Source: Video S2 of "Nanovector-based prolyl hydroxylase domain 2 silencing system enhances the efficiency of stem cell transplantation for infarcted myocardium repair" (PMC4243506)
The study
The authors make nanoparticles from an arginine-terminated generation 4 poly(amidoamine) dendrimer (Arg-G4), load them with siRNA against prolyl hydroxylase domain protein 2 (PHD2), and transfect primary mesenchymal stem cells (MSCs) from the bone marrow of male C57/BL6 mice. They test the system in culture and in a mouse model of myocardial infarction.

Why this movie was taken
It belongs to the live monitoring of MSCs during gene silencing. It shows the transfected cells (N/P ratio 10, 50 nM siRNA); Video S1 is the non-transfected counterpart. Single panel, phase contrast with a 10x objective on a Cell-IQ culture platform, 6-well plate; no fluorescent marker. Complexes were left on for 6 hours, then the medium was exchanged and culture continued for 42 hours. Images were taken every 5 minutes during the 48 hours; how the movie's frames map onto this is not stated. No clock or scale bar is visible. The Cell-IQ logo and the faint copyright text are overlays.

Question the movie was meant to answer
How do MSCs look and behave, including their proliferation, during and after exposure to the siRNA nanoparticles?

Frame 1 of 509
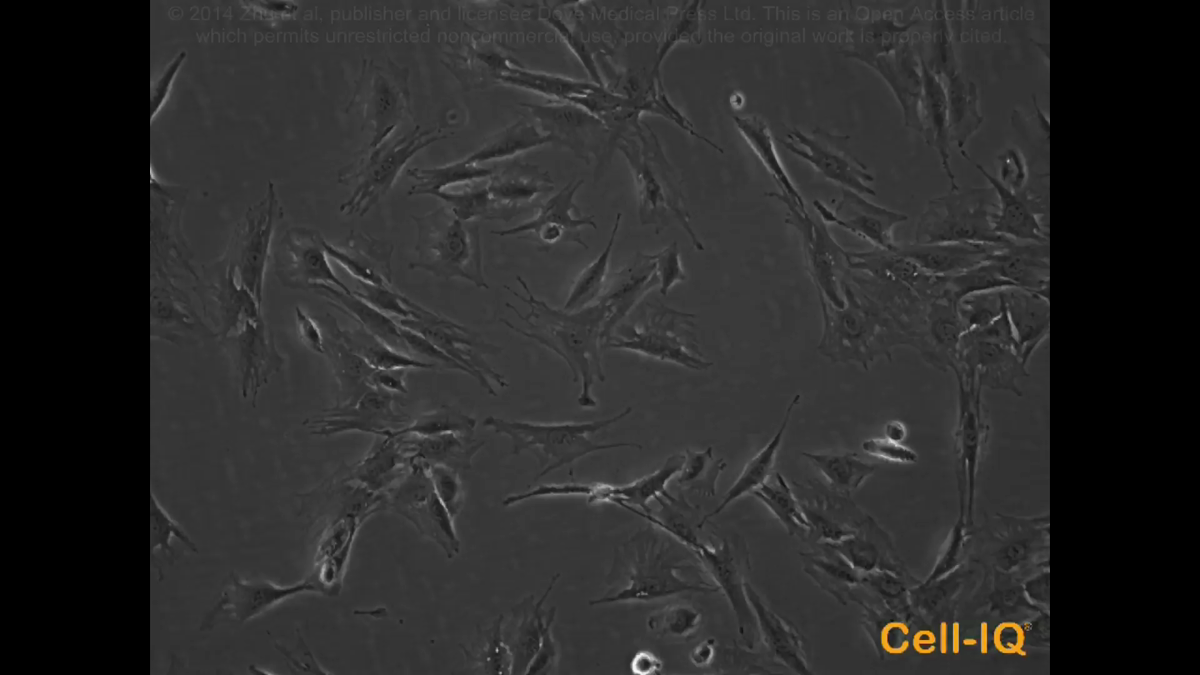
These are primary mouse bone marrow MSCs, adherent stromal cells that grip the plastic through focal adhesions, crawl by extending actin-rich protrusions and pulling in their tails, and round up to divide. In normal oxygen, PHD2 hydroxylates HIF-1α, marking it for VHL-dependent degradation. The cationic Arg-G4 dendrimer packs the siRNA and should bind the negatively charged cell surface and enter by endocytosis; siRNA that escapes the endosomes can guide RISC to cut PHD2 mRNA, letting HIF-1α accumulate. Polycations can also damage membranes, so the test here is whether the cells keep spreading, moving and dividing. Phase contrast cannot report uptake or knockdown.

At the start, the population is subconfluent and mostly well attached. Many cells are spindle-shaped, while others are broad, thin and multipolar. The central cell holds a wide sheet with branched processes on one side and a narrow, knob-ended one on another, probably a tail still held by its adhesion. Neighbours overlap in loose bundles, yet bare substrate leaves room to migrate and proliferate. A few compact, phase-bright bodies could be mitotic, dying or poorly attached cells, or debris; one frame cannot separate these. There is no widespread rounding or detachment, so no gross toxicity is evident at this starting point.

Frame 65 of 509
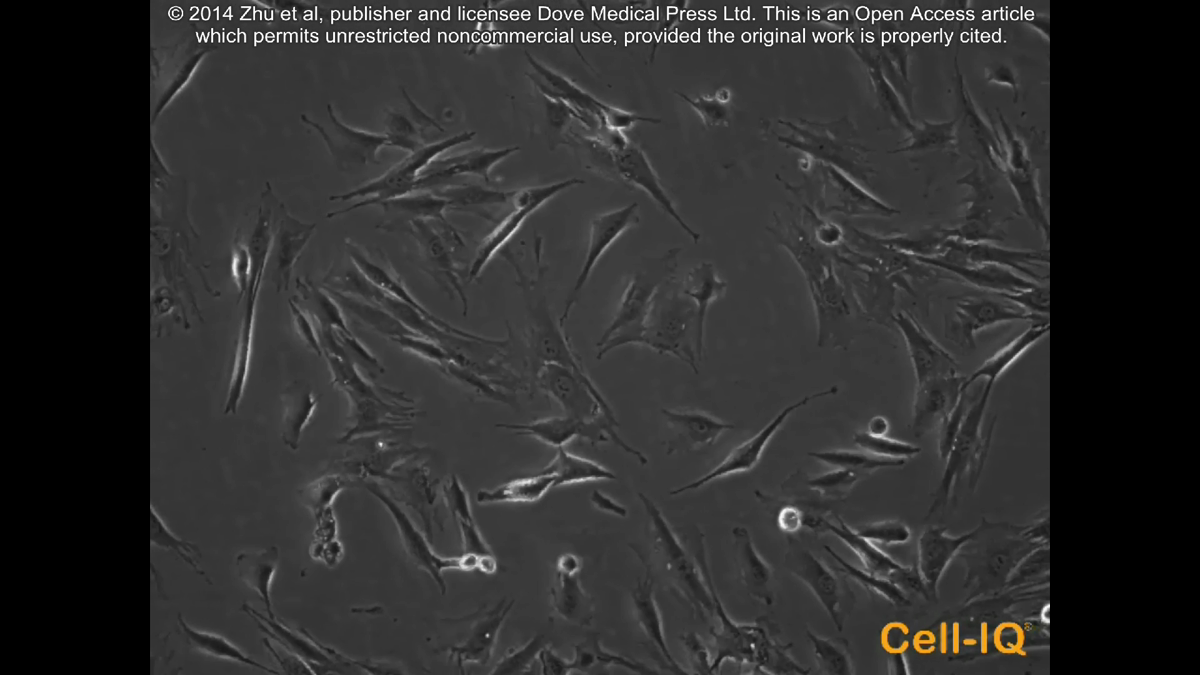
The MSCs are already dividing and crawling, so at least part of the population tolerates the early period. In the lower-left cluster, an elongated cell pulled in and brightened, split into two joined bodies, and the pair flattened again into two attached cells within about fifteen frames. That is mitotic rounding, division and respreading: the cell loosens its adhesions, actomyosin tension rounds the cortex, and the daughters rebuild adhesions. At least ten other paired bodies appeared across the field, beside the long bundle, among the upper cells and near the lower edge, and most flattened within a few frames; a fresh bright pair beside the cluster is probably another division.

Migration continues too: the broad central cell has drawn out lengthwise, and neighbours have regrouped, opening and closing gaps.

Not every round body recovers. Beside the lower-right cells, a dividing pair left one sphere that had still not respread long afterwards. Two small bodies stayed round throughout, more like dead cells or debris. A vesicle-filled cell end in the cluster has become a lobed clump, possibly a dying cell. Without the control, this cannot be blamed on the dendrimer.

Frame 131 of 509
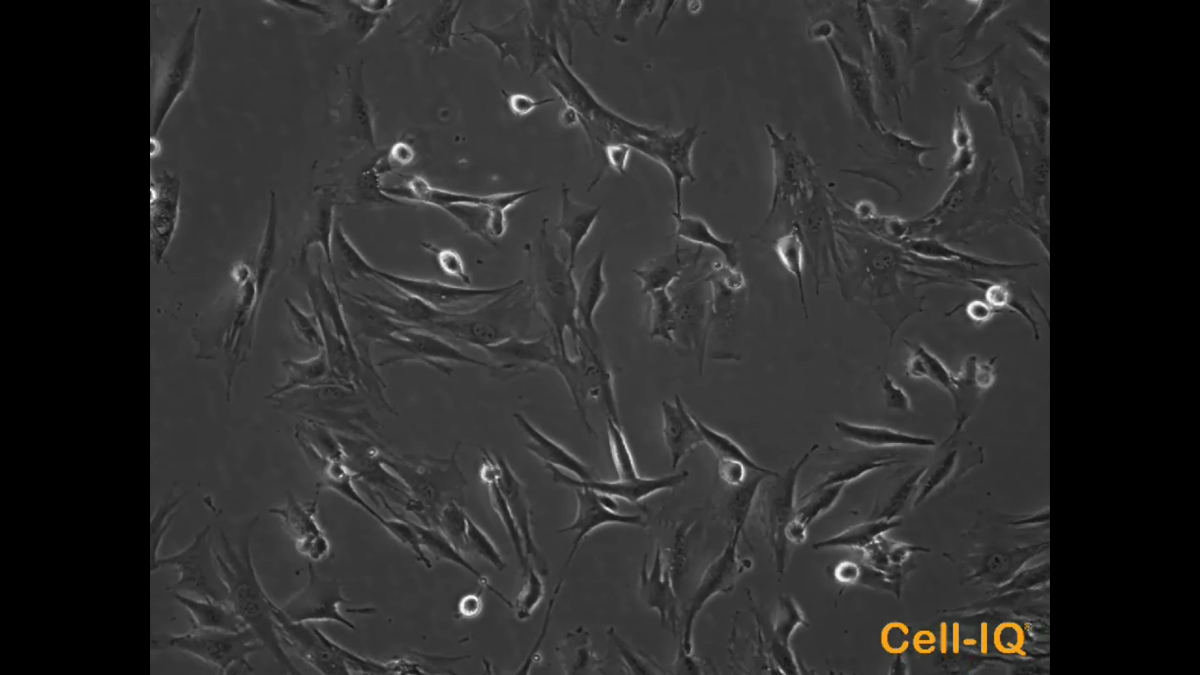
The MSCs keep cycling, and several divisions now finish in view. A tight bright pair formed beside the long cells on the right and soon gave way to flatter, attached cells; another beside the broad central sheet became two small, dark cells. The short rounding and quick respreading fit mitosis, with daughters rebuilding focal adhesions. The earlier "fresh pair" has also flattened, supporting division. Two round bodies now touching near the right edge are not one divided cell: these neighbours rounded one after the other, and the first has stayed round far longer than the dividing cells, so its outcome is doubtful.

Motility persists: spindle cells have regrouped below the centre, and the upper bundle has become a long, branched array reaching toward neighbours.

Stress or death runs alongside. The sphere left from the earlier division beside the lower-right cluster dimmed and turned granular without respreading, so it is probably dying or dead. A small body drifted through the bare gap, clearly unattached, and a nearby cluster has collapsed into a granular clump. More cells are bright and rounded or tailed than before, which could mean mitotic entry, adhesion loss or dendrimer-related stress; only the control and their later fate can tell.

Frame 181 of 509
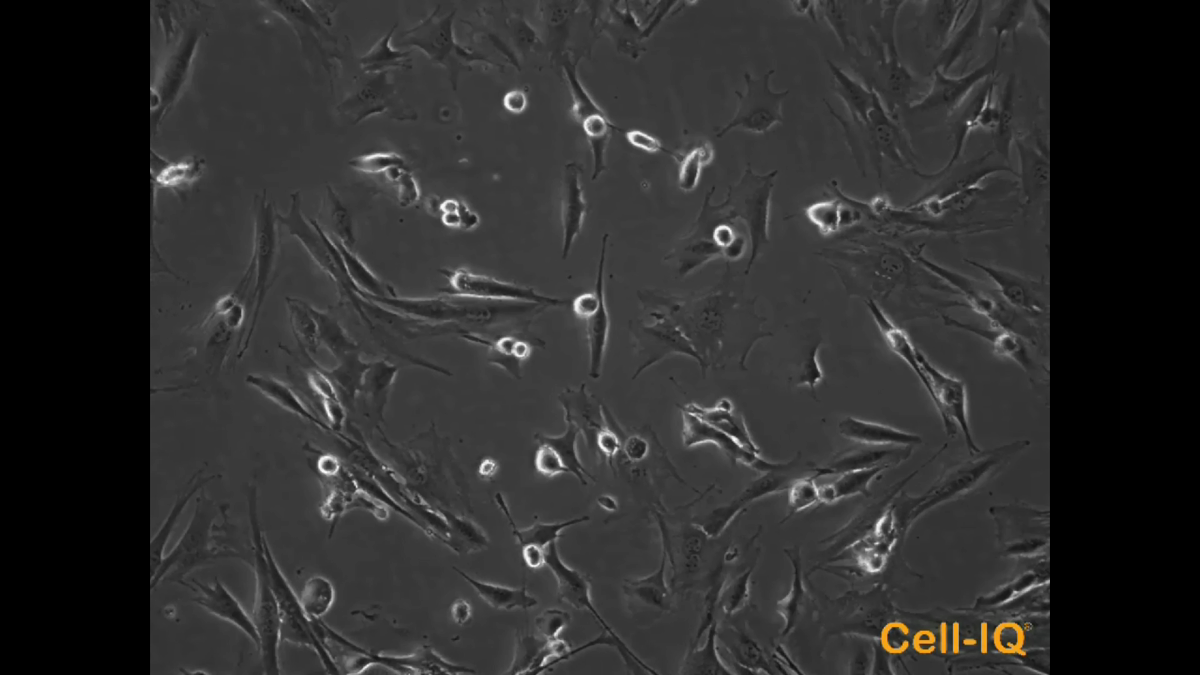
The MSC population keeps dividing while cell stress and death become more conspicuous. At the left margin of the spindle group, two tight bright pairs appeared together; one flattened almost at once and the other elongated more slowly, consistent with mitosis. A new pair below the long spindles is undecided.

Many other cells round up without recovering. The two neighbours near the right edge each lost their brightness abruptly, one after the other, and stayed round and granular, so prolonged rounding there probably ended in death. Near the centre, a bright cell beside the broad sheet separated into two bodies, and one of them stayed round beside a spindle for the rest of the interval, so if this was a division at least that daughter failed to rebuild its adhesions. Lower down, a slender spindle suddenly retracted, swelled into a pale sphere and collapsed into a small granular body, probably through membrane failure and loss of dense cytoplasm. The upper-left bundle retracted into lobed, beaded clumps, and the lower-right granular clump tightened further, suggesting adhesion loss and possibly apoptosis.

Dendrimer toxicity could drive this, but so could handling or culture stress; PHD2 silencing cannot be inferred.

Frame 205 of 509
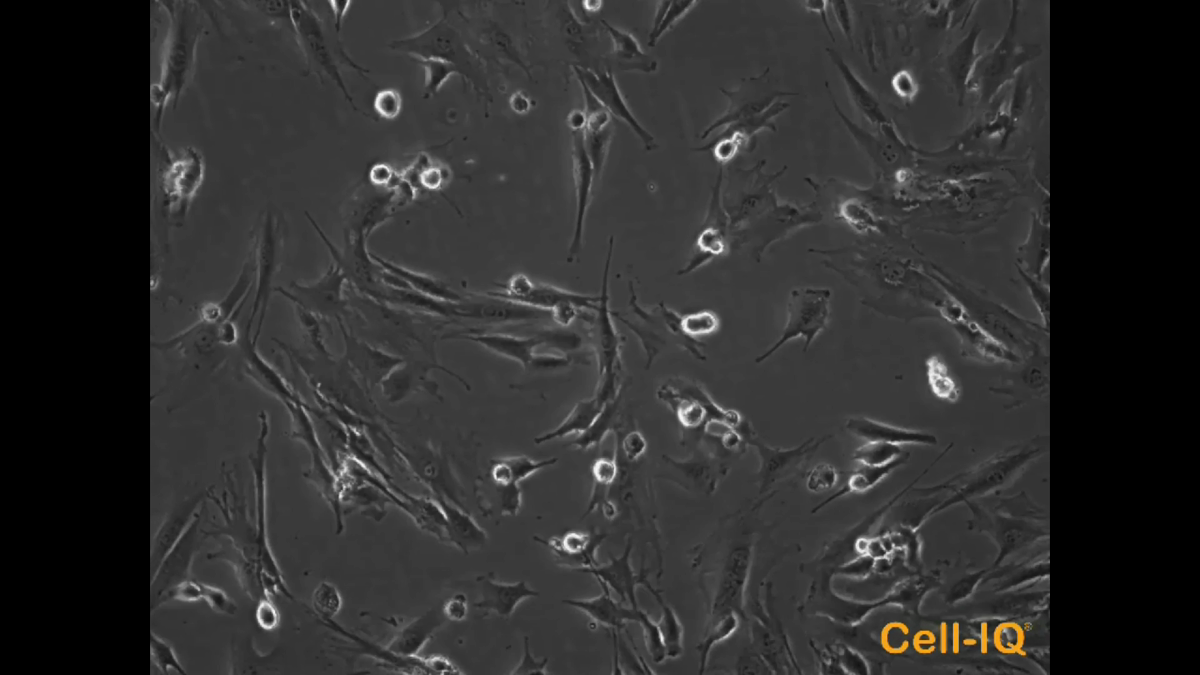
The MSCs keep dividing while others die beside them. Below the central spindles, two neighbouring cells rounded up, split into tight pairs one shortly after the other, and were spread again a few frames later. Another cell did the same near the lower left edge. The undecided pair below the long spindles is now two elongated attached cells, so it did divide. These daughters can therefore complete cytokinesis and rebuild adhesions.

The round body beside the central spindle went the other way: it abruptly lost its brightness, turned granular and never respread. An isolated round cell near the top dimmed just as abruptly. Both probably lost membrane integrity and leaked dense cytoplasm, supporting the earlier suspicion of death. On the right, a spindle pair stayed extended, then quickly retracted into a bright, lobed clump. That could be blebbing before death, but one end first rounded and became a tight pair, so neighbouring mitoses are equally possible; respreading would decide.

Part of the broad central sheet has just withdrawn into a bright oval body, possibly entering mitosis; its outcome is also open. The cause of the deaths remains open.

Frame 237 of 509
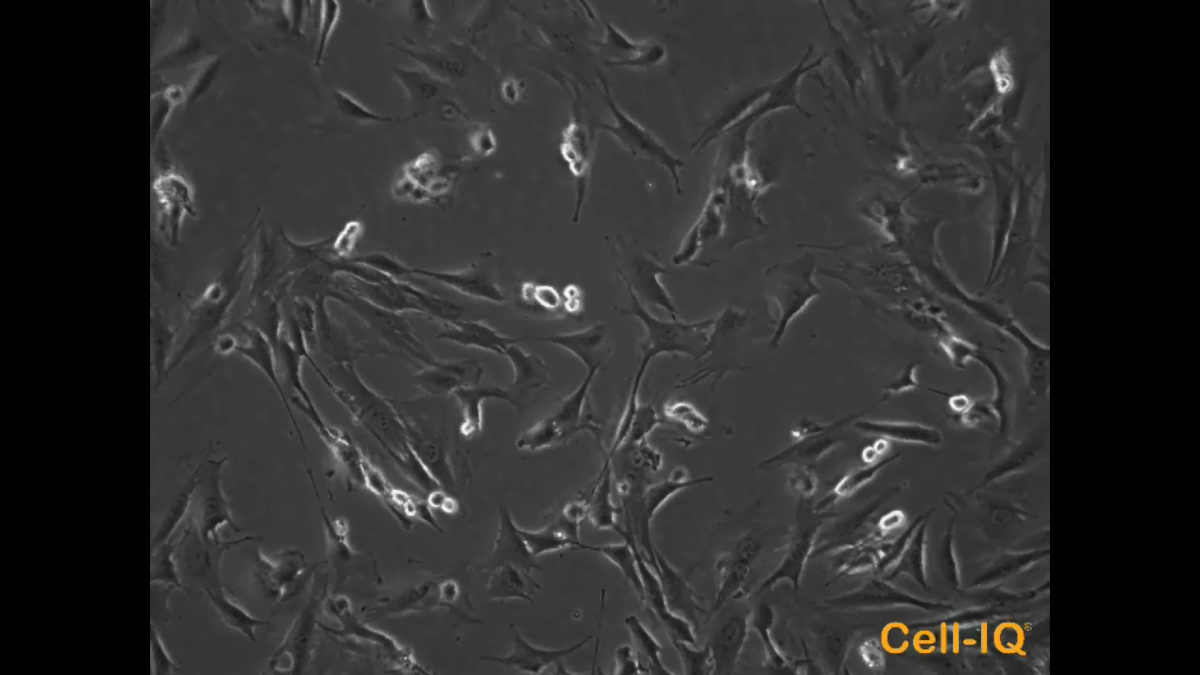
The MSCs are still renewing themselves, and rounding proves to be a poor sign of death. The oval body drawn out of the central sheet quickly flattened back among attached cells, which favours mitosis over collapse. An isolated round cell near the upper left split into a tight pair that soon lost its roundness, probably as its daughters regained adhesion. Two fresh bright pairs at the tip of the lower-left bundle are undecided.

On the right, the retracted clump spread a thin veil over the substrate, and an angular, attached cell then moved away from it, leaving a round body and ragged material behind. At least part of the clump was therefore alive, which argues against wholesale apoptosis. A bright pair near the right-hand spindles has stayed rounded for most of the interval, so its adhesion or survival may have failed after division.

The long bundle has also come apart. Its arching arm thinned, let go of a lobed clump and became a sphere that lengthened, while its far end rounded into bright bodies including a tight pair. Cells entering mitosis and dropping their adhesions probably explain much of this; contraction and migration of the neighbours could contribute. Whether the dendrimer plays any part still needs the control.

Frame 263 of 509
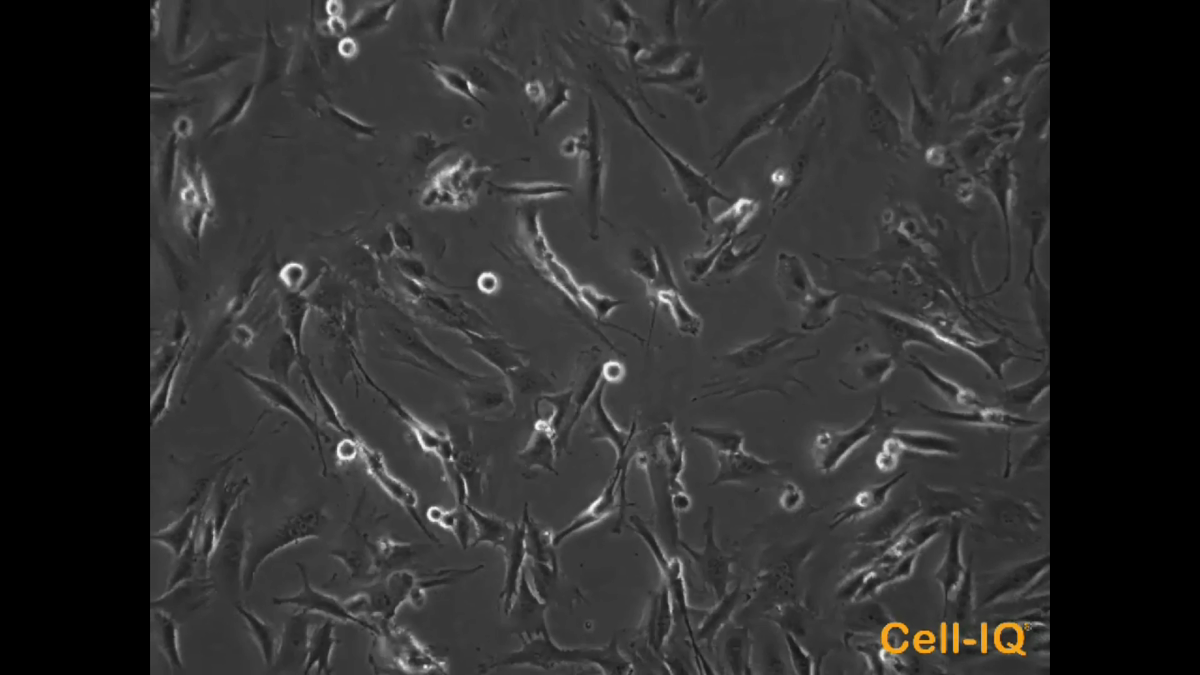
The MSCs are in a busy round of division, and several cells that looked stressed have recovered. Right of the central sheet, one attached spindle cell drew into a bright ball, split, and flattened into two daughters within the interval, one sooner than the other, a complete mitosis. Similar pairs formed and respread near the lower left and central cells, and both undecided pairs at the bundle tip flattened too.

The bright bodies in the bare gap at the bundle's far end elongated into thin, attached spindles, so that rounding was reversible and probably included divisions. What remained of the right-hand clump also drew out into parallel, attached spindles. Near the upper centre, a lobed, tailed clump likewise gave way to slender spindle cells. Lobing alone is therefore not proof of apoptosis.

The granular upper-left clump never respread, and the pair beside the right-hand spindles remains rounded, both consistent with lasting damage. An isolated spindle in the left-central gap has just become a sphere, probably entering mitosis, but its outcome is open.

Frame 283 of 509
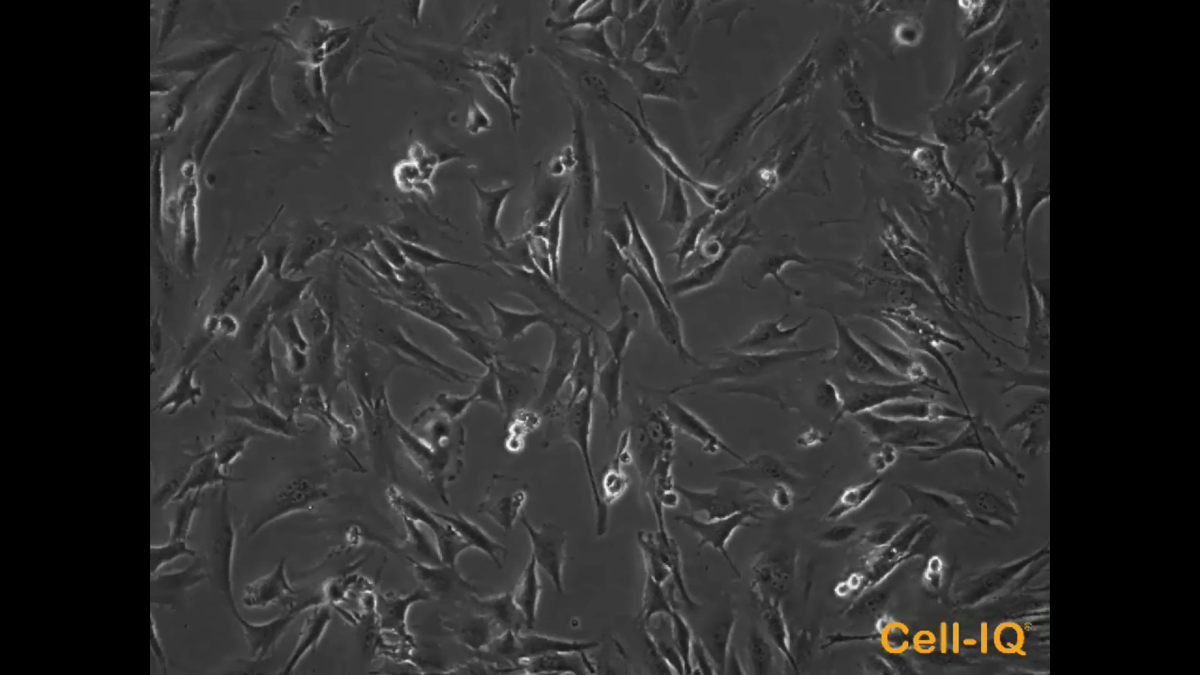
The MSCs are dividing fast enough to fill their own gaps. The isolated sphere in the left-central gap did enter mitosis: it split into a pair, flattened into two angular cells, and these crawled off to join neighbours. In the same gap two more cells then rounded and divided one after the other; the first pair's daughters are attached, and the second's have lost their roundness. Spheres in the lower-left bundle followed the same course, and the bundle has loosened into separate spindles, probably as daughters rebuilt adhesions and spread over the free plastic.

Some cells fare worse. The upper-left clump is now a set of bright lobes that shift without respreading, consistent with apoptotic blebbing, although one lobe could be a rounded cell. Beside the right-hand spindles, small bodies remain rounded but dimmer, consistent with lasting damage. A bright pair below the centre has stayed rounded longer than its dividing neighbours. Fresh pairs at lower right remain undecided.

Proliferation clearly persists, but whether the nanoparticles alter its rate needs the control.

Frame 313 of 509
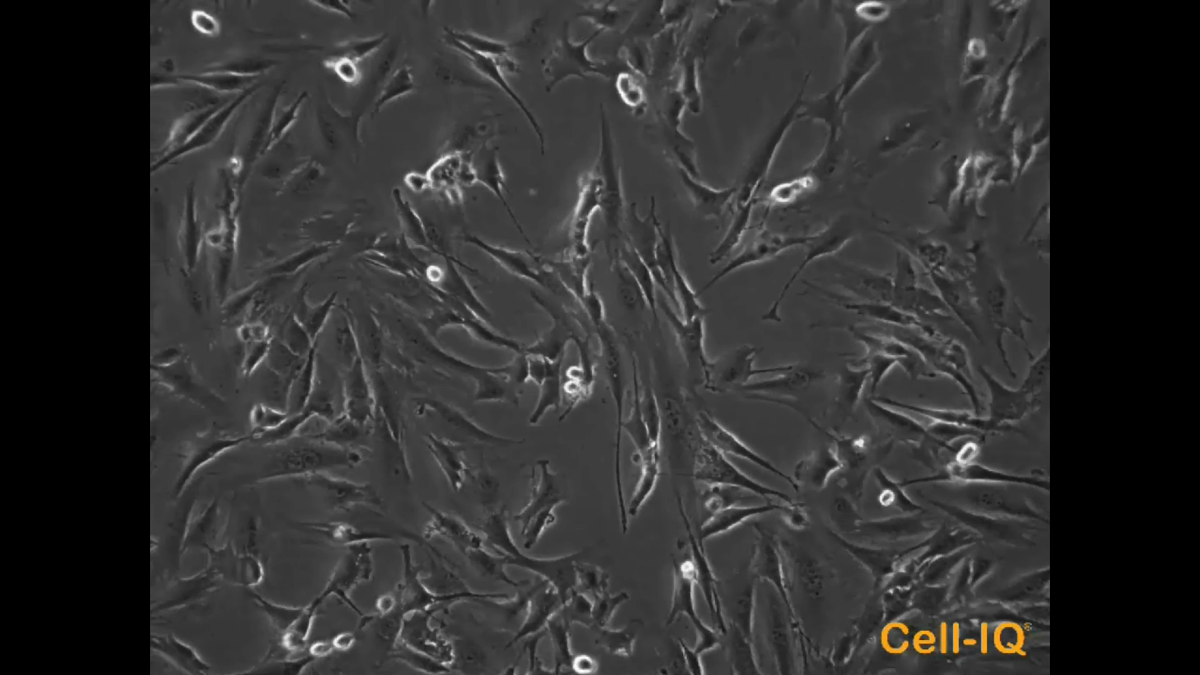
The MSCs are still turning over division after division, and their daughters rejoin the motile sheet. Beside the right-hand spindles, a tailed cell rounded and split; one daughter appears to have flattened while a rounded body remains nearby. Just above them, two large spheres became a lobed group, then gave way to attached cells, probably two neighbouring mitoses. Another division finished at lower right, where one earlier undecided pair also respread. The slow pair below the centre eventually lost its roundness too, so my doubt about it was probably too pessimistic.

Readhesion can be caught in the act in the upper-right gap: an isolated sphere pushed out a thin, even skirt in all directions, flattened into a broad, faint cell and stayed attached, as expected when lamellipodia form all round a cell before it polarises. In the centre, a bright, tailed cell re-elongated and spindles lined up into a long parallel array, so adhesion and polarity remain recoverable.

Losses continue. Below that array, a sphere shrank into a compact, lobed body without respreading, probably apoptosis. The upper-left clump remains unspread. Many freshly rounded cells are undecided.

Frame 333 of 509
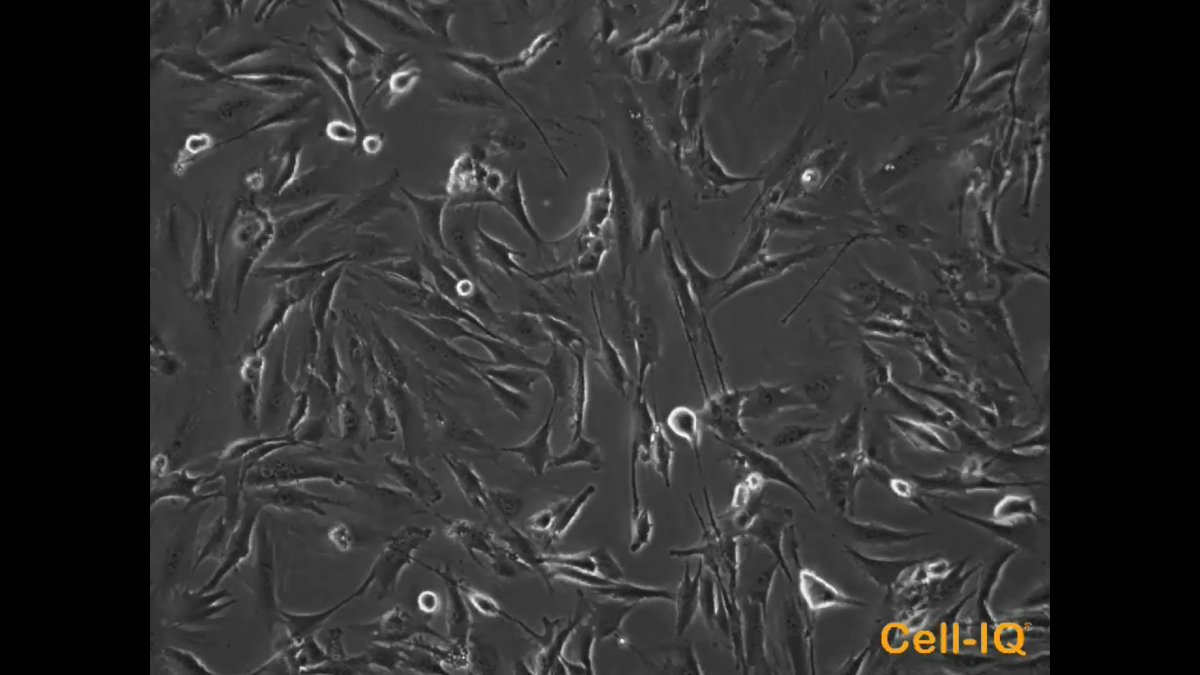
The MSCs sustain a brisk wave of division, and many of the rounded cells I left undecided have completed it. Beside the right-hand spindles, a flat cell rounded, split and quickly became a darker, attached cell group; others near the right edge did the same. The tight pair left of the central array also re-elongated, so cortical rounding, cytokinesis and renewed adhesion still work as a sequence.

Even broad cells let go fast. The wide sheet within the central array held its spread for most of the interval, then gave way to a tailed, bright teardrop, and a large flat cell at lower right shrank from ragged edges into a bright wedge. Both probably entered mitosis by dismantling adhesions under actomyosin tension, but could be detaching.

Two small spheres, one beside a right-hand spindle and one left of centre, stayed round while neighbours divided and respread, suggesting arrest or death. The upper-left clump remains unspread.

